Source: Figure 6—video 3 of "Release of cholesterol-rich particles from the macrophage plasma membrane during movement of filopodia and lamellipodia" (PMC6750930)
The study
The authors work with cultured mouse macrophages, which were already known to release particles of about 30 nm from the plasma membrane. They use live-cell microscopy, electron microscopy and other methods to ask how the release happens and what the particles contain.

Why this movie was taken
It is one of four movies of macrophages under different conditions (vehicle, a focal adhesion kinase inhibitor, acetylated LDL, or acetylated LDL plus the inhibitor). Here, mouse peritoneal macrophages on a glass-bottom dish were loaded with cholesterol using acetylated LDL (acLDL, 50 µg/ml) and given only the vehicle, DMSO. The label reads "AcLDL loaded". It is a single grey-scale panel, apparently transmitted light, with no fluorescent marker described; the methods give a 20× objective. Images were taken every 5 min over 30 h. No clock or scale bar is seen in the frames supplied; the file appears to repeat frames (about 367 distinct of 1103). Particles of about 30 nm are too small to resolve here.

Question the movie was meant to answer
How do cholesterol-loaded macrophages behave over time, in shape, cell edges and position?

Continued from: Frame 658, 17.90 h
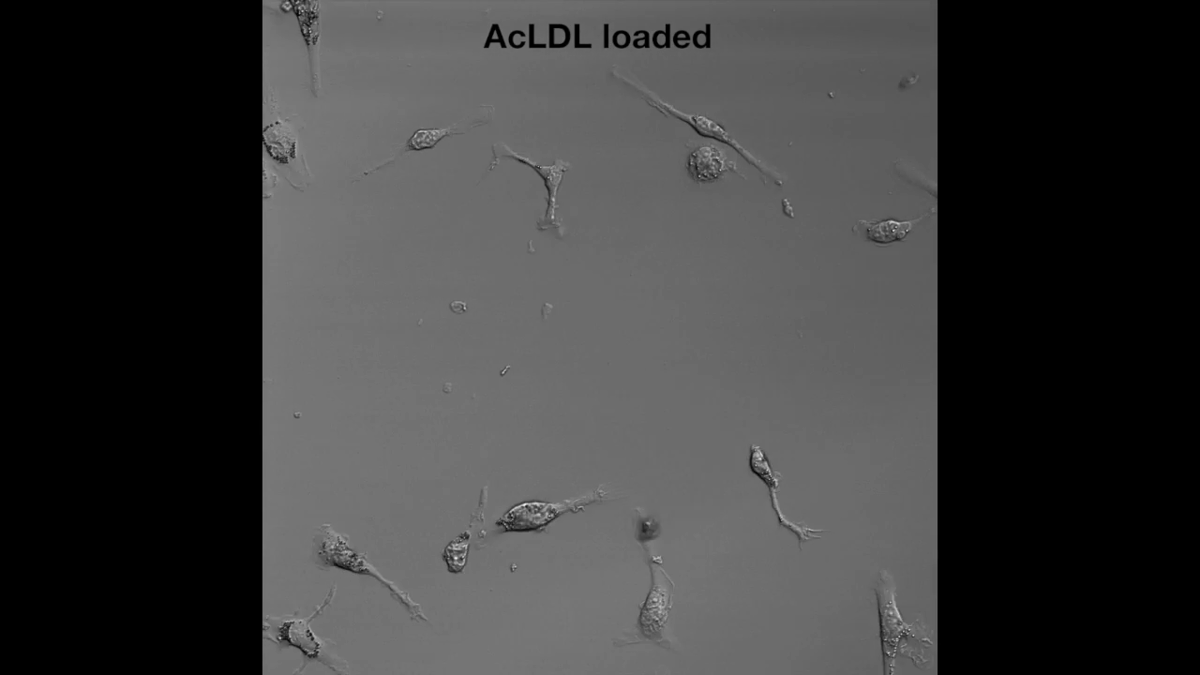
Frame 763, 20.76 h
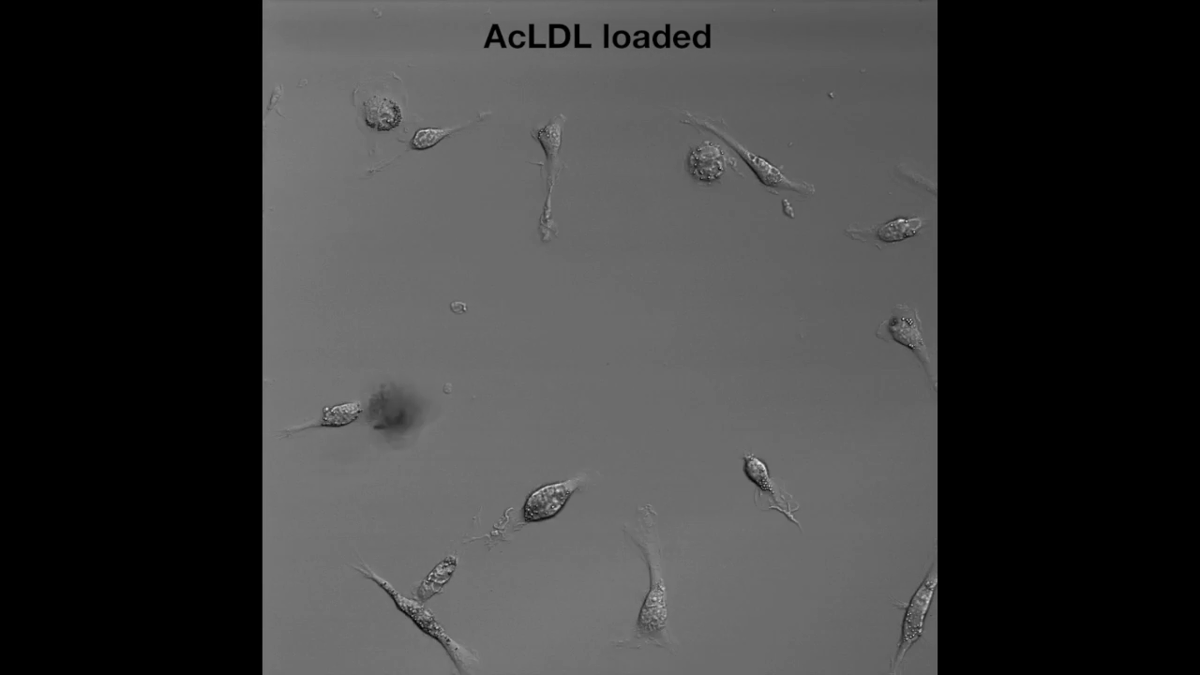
Two loaded macrophages now shuttle back and forth along their own axes, which extends the case for polarity switching driven from within. The long lower-left cell sends its body toward one end by 18.86 h, fans a lamella from the emptied end at 19.35 h, flows back by 19.81 h, then returns by 20.76 h. The short-tailed cell on the right swaps its body between ends at nearly every half-hourly view. Probably two adhesive ends compete through actin assembly, while contraction drives cytoplasm toward whichever prevails; the outcome is much motion but little net travel.

The granule-packed cell comes to lie against its smaller neighbour from 18.86 to 19.81 h, then backs away without visible merging, trailing branched threads, probably retraction fibres held by lingering adhesions.

The forked cell withdraws its side arm and becomes bipolar, its body ending in the upper arm. A dark-granule cell crosses to the upper-left tailed cell by 18.86 h and settles as a rounded body within a thin lamella. The three-armed cell stays anchored.

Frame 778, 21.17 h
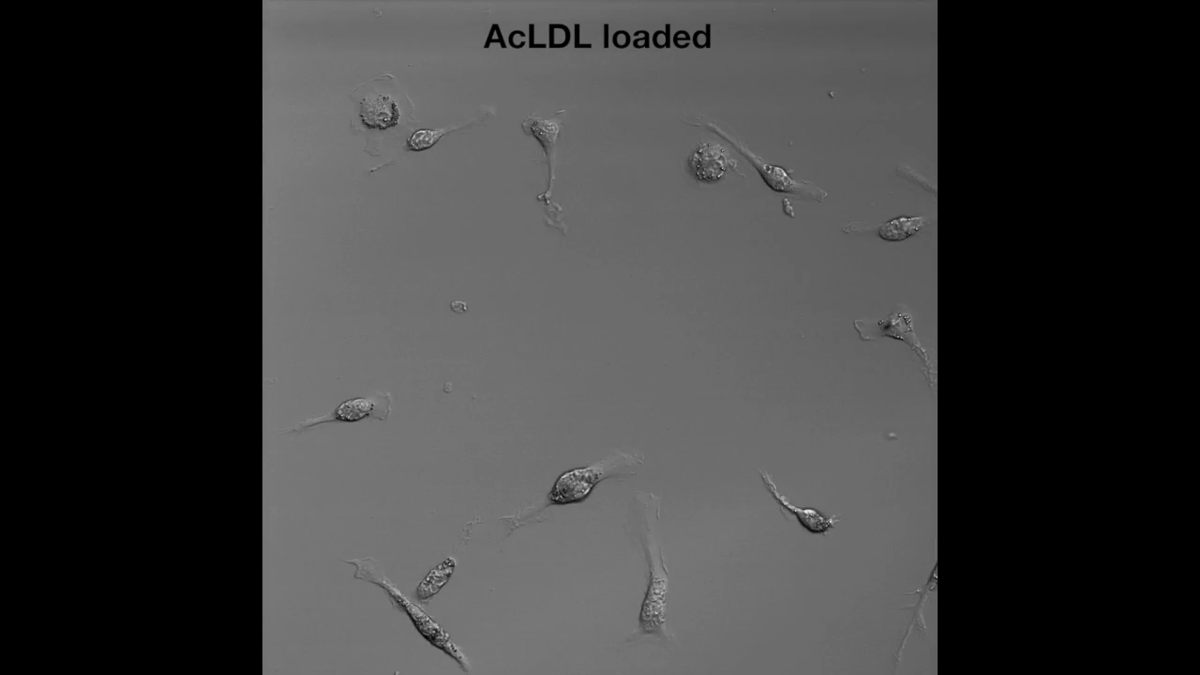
The short-tailed right-hand cell shows the order of a polarity swap: its thready rear fans into a lamella by 20.82 h, its body flows into that end by 20.98 h, and the emptied end becomes a thin tail. A new front preceding the body supports actin assembly at the rear starting the reversal, with contraction probably then moving the cytoplasm. The long lower-left cell may be preparing another swap: its upper end fans out by 21.17 h while its lower front narrows, though its body has not turned back.

The granule-packed cell crawls on behind a lengthening lamella and gathers its branched rear threads into one tail. A faint patch stays near its smaller neighbour, perhaps membrane left on the glass, though a thin process from that neighbour is possible.

The forked cell broadens its upper front as its lower process retracts to a knob, with a flimsy sheet beyond. The left tailed cell spreads a lamella and inches forward; the three-armed cell remains anchored.

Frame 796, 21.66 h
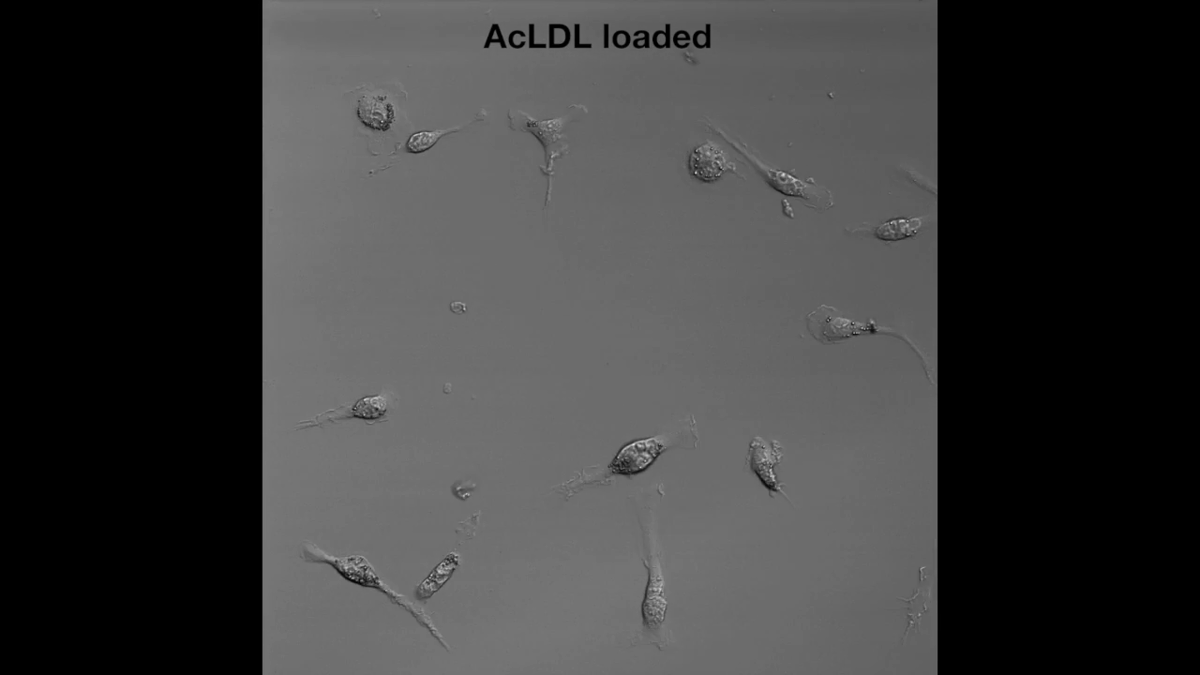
The long lower-left macrophage completes the swap it seemed to be preparing, in the same order as the right-hand cell before it. Its upper end fans into a wide lamella at 21.25 h, its body shifts into that end by 21.34 h, and the emptied end thins into a tail. The abrupt body move suggests contraction driving cytoplasm once the new front grips, though adhesions are not visible here. The short-tailed right-hand cell first strengthens its lower front, but its far end ruffles at 21.58 h and the body has swung there by 21.66 h.

The dark-granule cell at right commits to one direction, advancing behind a broad lamella with granules gathered in its tail neck. The granule-packed cell also advances, its rear fraying into threads. The forked cell retracts its lower process and splits its front in two.

The patch beside the smaller neighbour keeps changing shape, ending as a small sheet, which favours a living process over abandoned membrane. The three-armed cell stays anchored.

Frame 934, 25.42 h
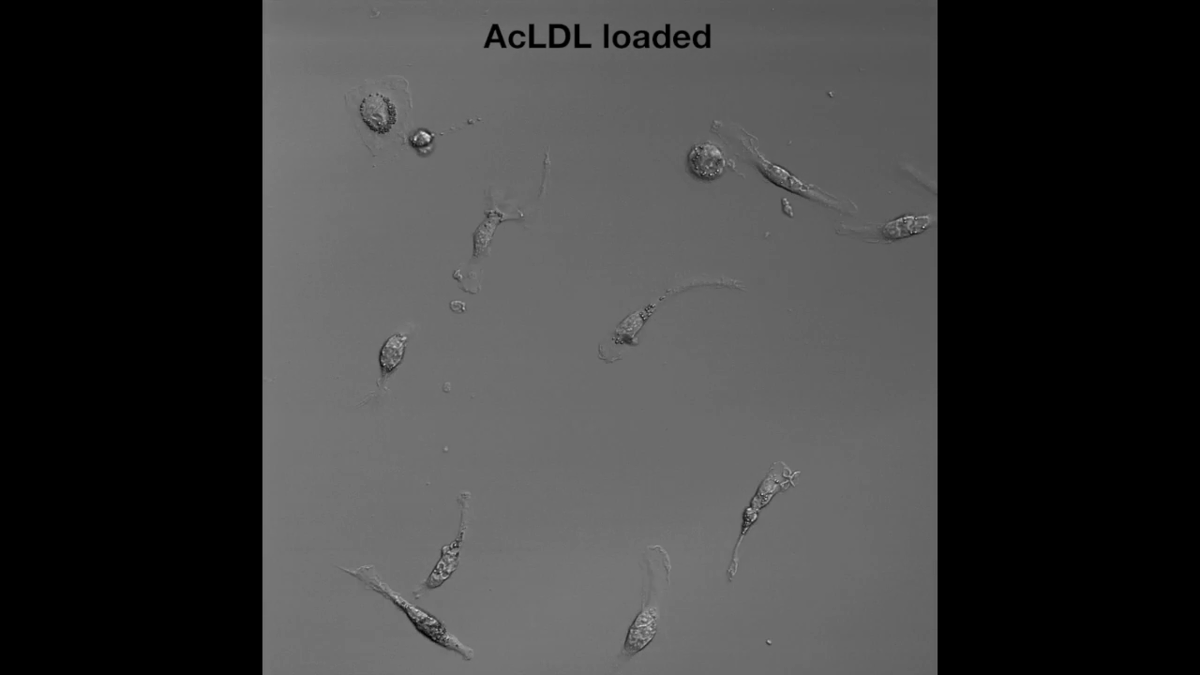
The upper-left tailed macrophage collapses and probably dies, and it does so within about one imaging interval. Still spread between two thin processes at 23.36 h, it has broken into bright lumps by 23.41 h, and both processes have turned into rows of beads. The lumps keep shifting, then round into a compact, refractile body by 25.42 h. Such abrupt blebbing and fragmentation suits apoptosis, though detachment without death is possible. The adjacent dark-granule cell stays spread, and no engulfment is seen.

The long lower-left cell twice fans its lower end before its body moves there (22.92–23.54 h and 24.80–25.42 h), strengthening the case that a new front starts each reversal. The short-tailed right-hand cell also keeps reversing. The granule-packed cell passes it and leaves the field, while the dark-granule traveller advances, then turns, granules still crowding its tail neck.

The forked cell pours its body into its lower process and migrates away, leaving a thin strand barely linked to it. The three-armed cell shortens its long arm, then reopens the tip. The smaller neighbour's patch now joins its process, supporting living membrane.

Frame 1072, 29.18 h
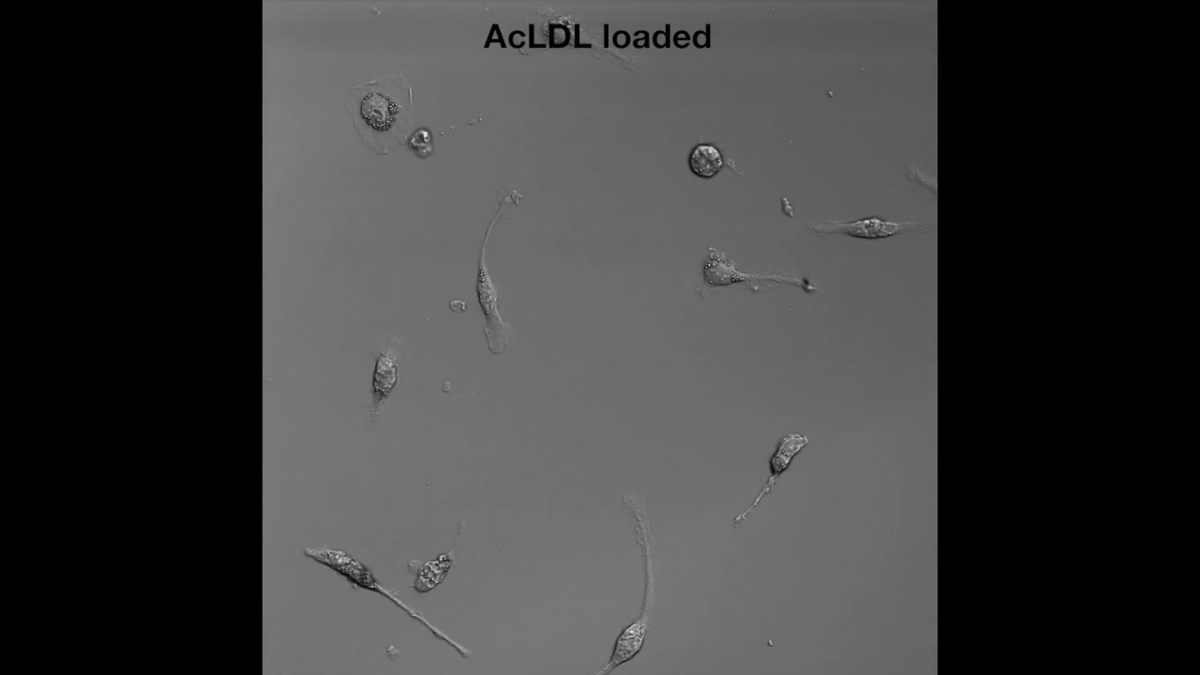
Back-and-forth polarity switching is now the commonest behaviour among the loaded macrophages, still vigorous near 29 h. The dark-granule traveller joins in: its tail broadens at 26.05 h, its body occupies that end by 26.68 h, and after its new rear fans at 28.56 h it swings back by 29.18 h. The long lower-left cell repeats this order, which again fits new adhesive fronts forming before contraction shifts the cytoplasm. The short-tailed right-hand cell rounds up between swaps, perhaps while its adhesions are weak.

The vacuole-rich cell, spread but stationary until now, draws in its thin margin from about 27 h and by about 28.3 h is a smooth, sharply outlined sphere. It has probably loosened its adhesions; without a viability marker, simple rounding and early distress look alike.

The forked cell also turns back, its body in the upper end by 26.68 h and the lower by 29.18 h; its thin strand rejoined it at 26.05 h. The three-armed cell's long stall ends: its body follows its lengthening arm, then retreats as the tip collapses. The upper-right cell migrates steadily away. The smaller lower-left neighbour shows more prominent vacuoles, perhaps swollen endolysosomes. The collapsed cell remains uneaten.

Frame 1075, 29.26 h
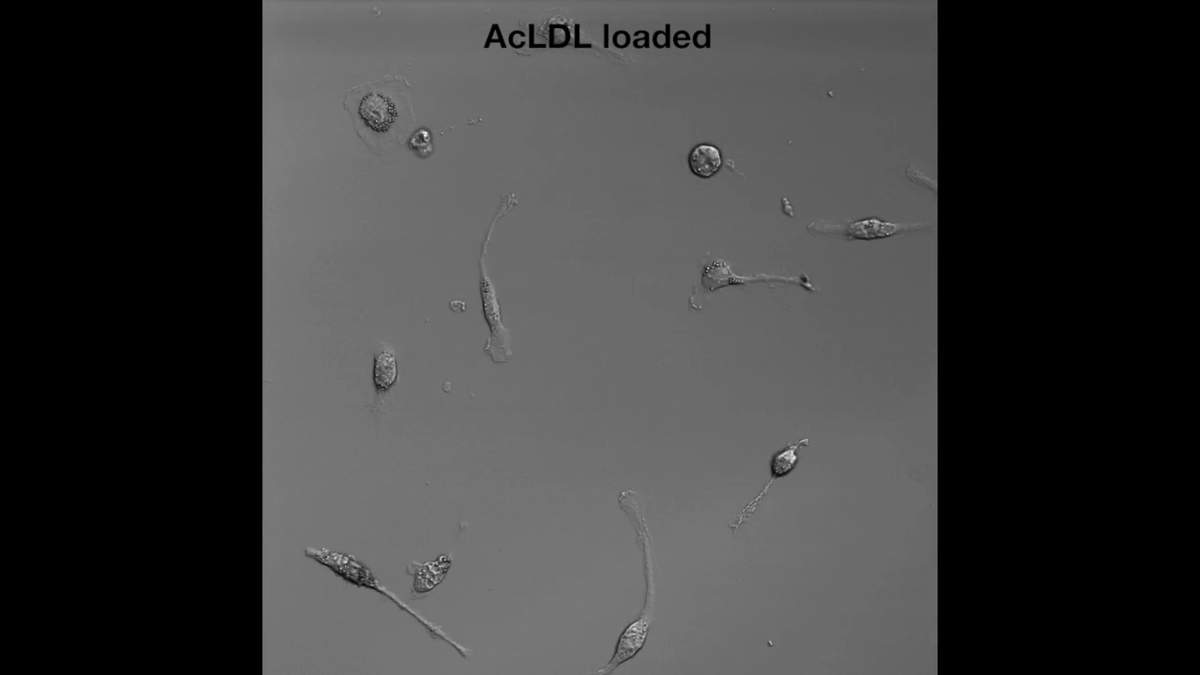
The short-tailed right-hand macrophage appears to enter another polarity swap, caught here over about one imaging interval. Its upper front shrinks to a ruffled stub, its body compacts, and its thin tail broadens into a frilled process before any clear body transfer. This fits actin assembly restarting at the rear while contraction rounds the body, though completion is not yet seen.

The forked cell keeps advancing: its lower lamella extends, the body follows, and the upper process slips slightly after it. The lower-centre three-armed cell reopens the tip of its long arm into a rounded lamella, so the earlier collapse was temporary, but its body barely moves.

The dark-granule traveller extends a flimsy, curled protrusion from its front, perhaps the folded edge of a very thin lamella. The upper-left dark-granule cell smooths its folded margin into a broad sheet without travelling, while the compact cell at left draws in its end fringes. The collapsed cell is unchanged.

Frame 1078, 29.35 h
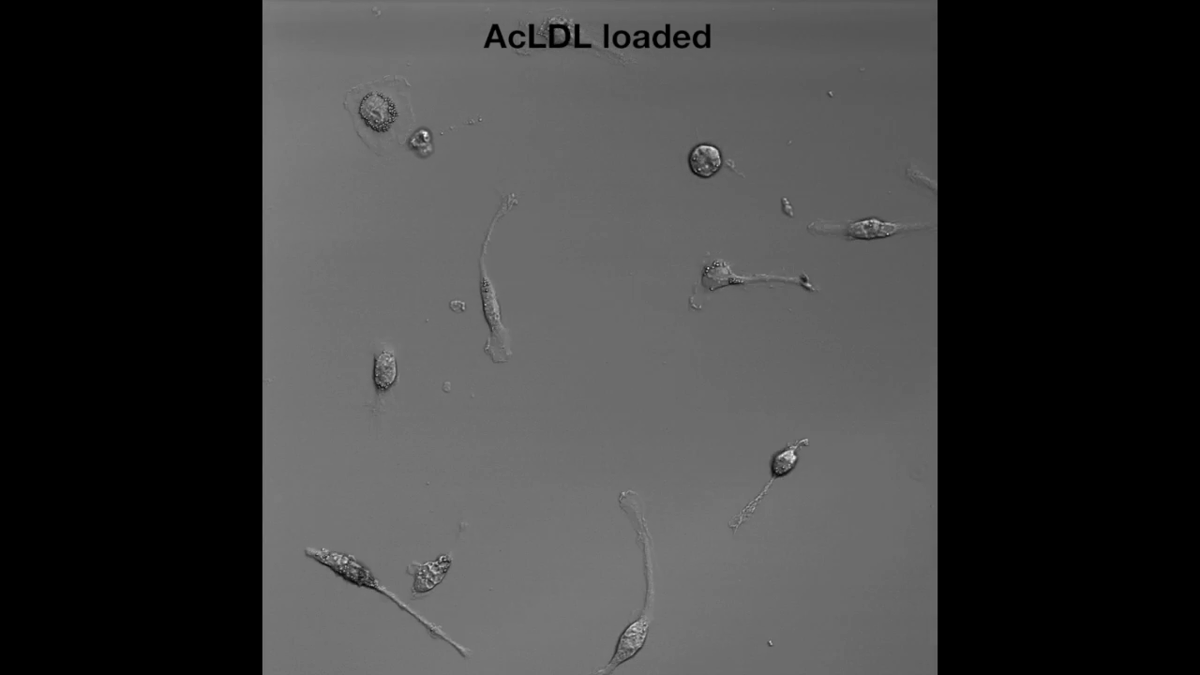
The macrophages show no visible change over this interval, and this is probably a repeat of the same exposure rather than a biological pause. Even their fastest-changing parts, the frilled tail of the short-tailed right-hand cell, the forked cell's lower lamella and the dark-granule traveller's curled protrusion, keep the same outlines, although such edges have been remodelling within about one imaging interval throughout the movie. All the cells stopping together would be unlikely, and the file is known to repeat frames.

The short-tailed cell's possible polarity swap therefore remains unresolved: its body is still compact between a ruffled stub and a frilled process, with no transfer of cytoplasm seen. The forked cell's advance and the three-armed cell's reopened tip are likewise neither extended nor reversed.

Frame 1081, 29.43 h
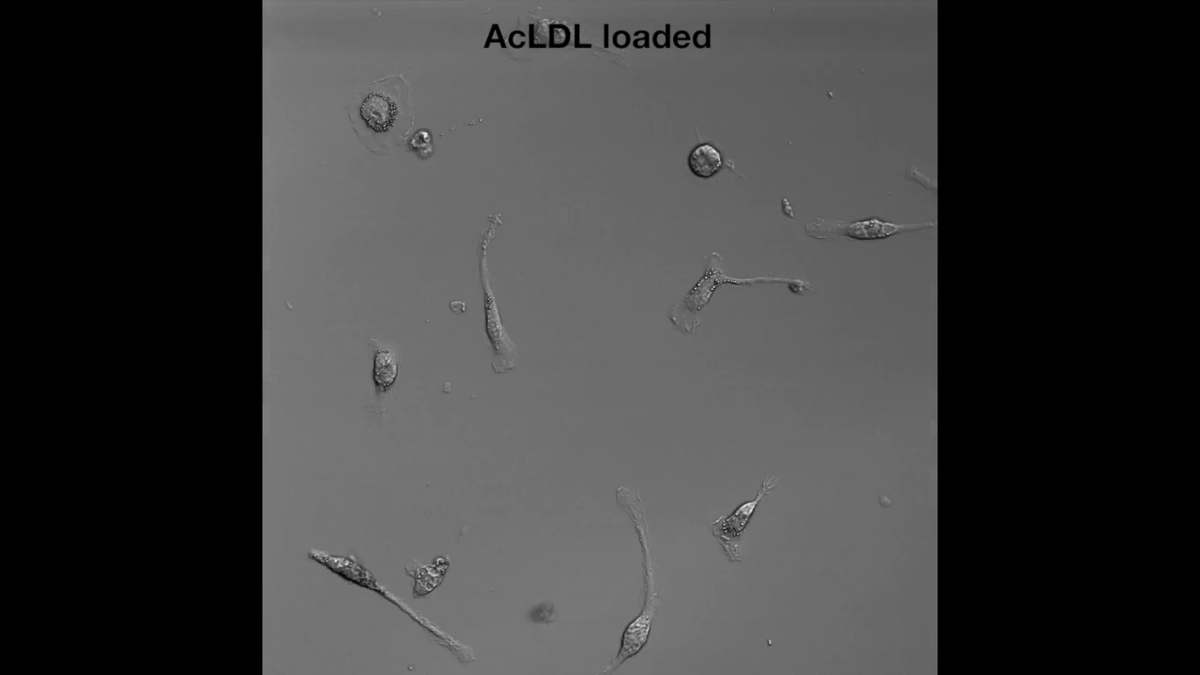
The short-tailed right-hand macrophage now takes up the swap left unresolved at 29.26 h, though whether the new front will hold cannot yet be told. Its frilled tail opens into a ruffled sheet, its compact body shifts toward it, and granules then gather beside the new front. The opposite tip stays almost fixed while the body draws a process out from it and its end splays into fine threads. These are probably retraction fibres held by old adhesions, though fresh filopodia are possible. Contraction of the body probably helps drive cytoplasm forward once the sheet grips.

The dark-granule traveller repeats this order: its curled protrusion flattens into a lamella, then the body flows into it, lined by granules. This supports the curl having been part of a thin living lamella. A second small lamella opens behind the body, while the long tail holds.

The forked cell advances as its upper process slips after it. The long lower-left cell fans its lower tip without body transfer, perhaps preparing another reversal; the three-armed cell barely moves.

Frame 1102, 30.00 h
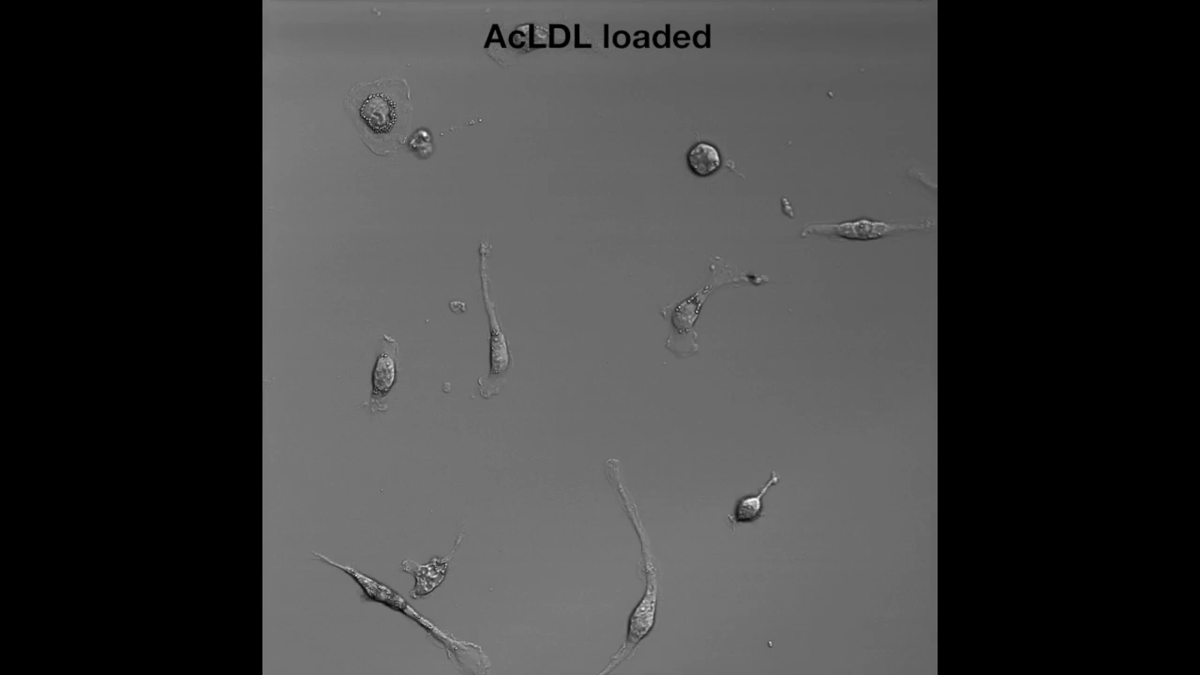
The short-tailed right-hand macrophage abandons its swap: the new sheet collapses by 29.54 h and the body is rounded by 29.62 h. The opposite process then thickens with frills and thins again to a knobbed stalk, so neither end establishes a lasting front. Probably the sheet's adhesions failed while cortical contraction rounded the body.

The long lower-left cell shows the contrasting outcome. Its lower tip keeps fanning, the body follows from about 29.7 h, and the emptied upper end thins into a tail, supporting the front-before-body order.

The forked cell advances with its rear slipping forward, and the dark-granule traveller's body moves toward its front lamella as its tail shortens and its second lamella breaks down into a flimsy, ragged sheet. The three-armed cell lengthens its arm and its body edges after it. At 30 h most loaded cells are still remodelling vigorously, though the collapsed cell remains uneaten.

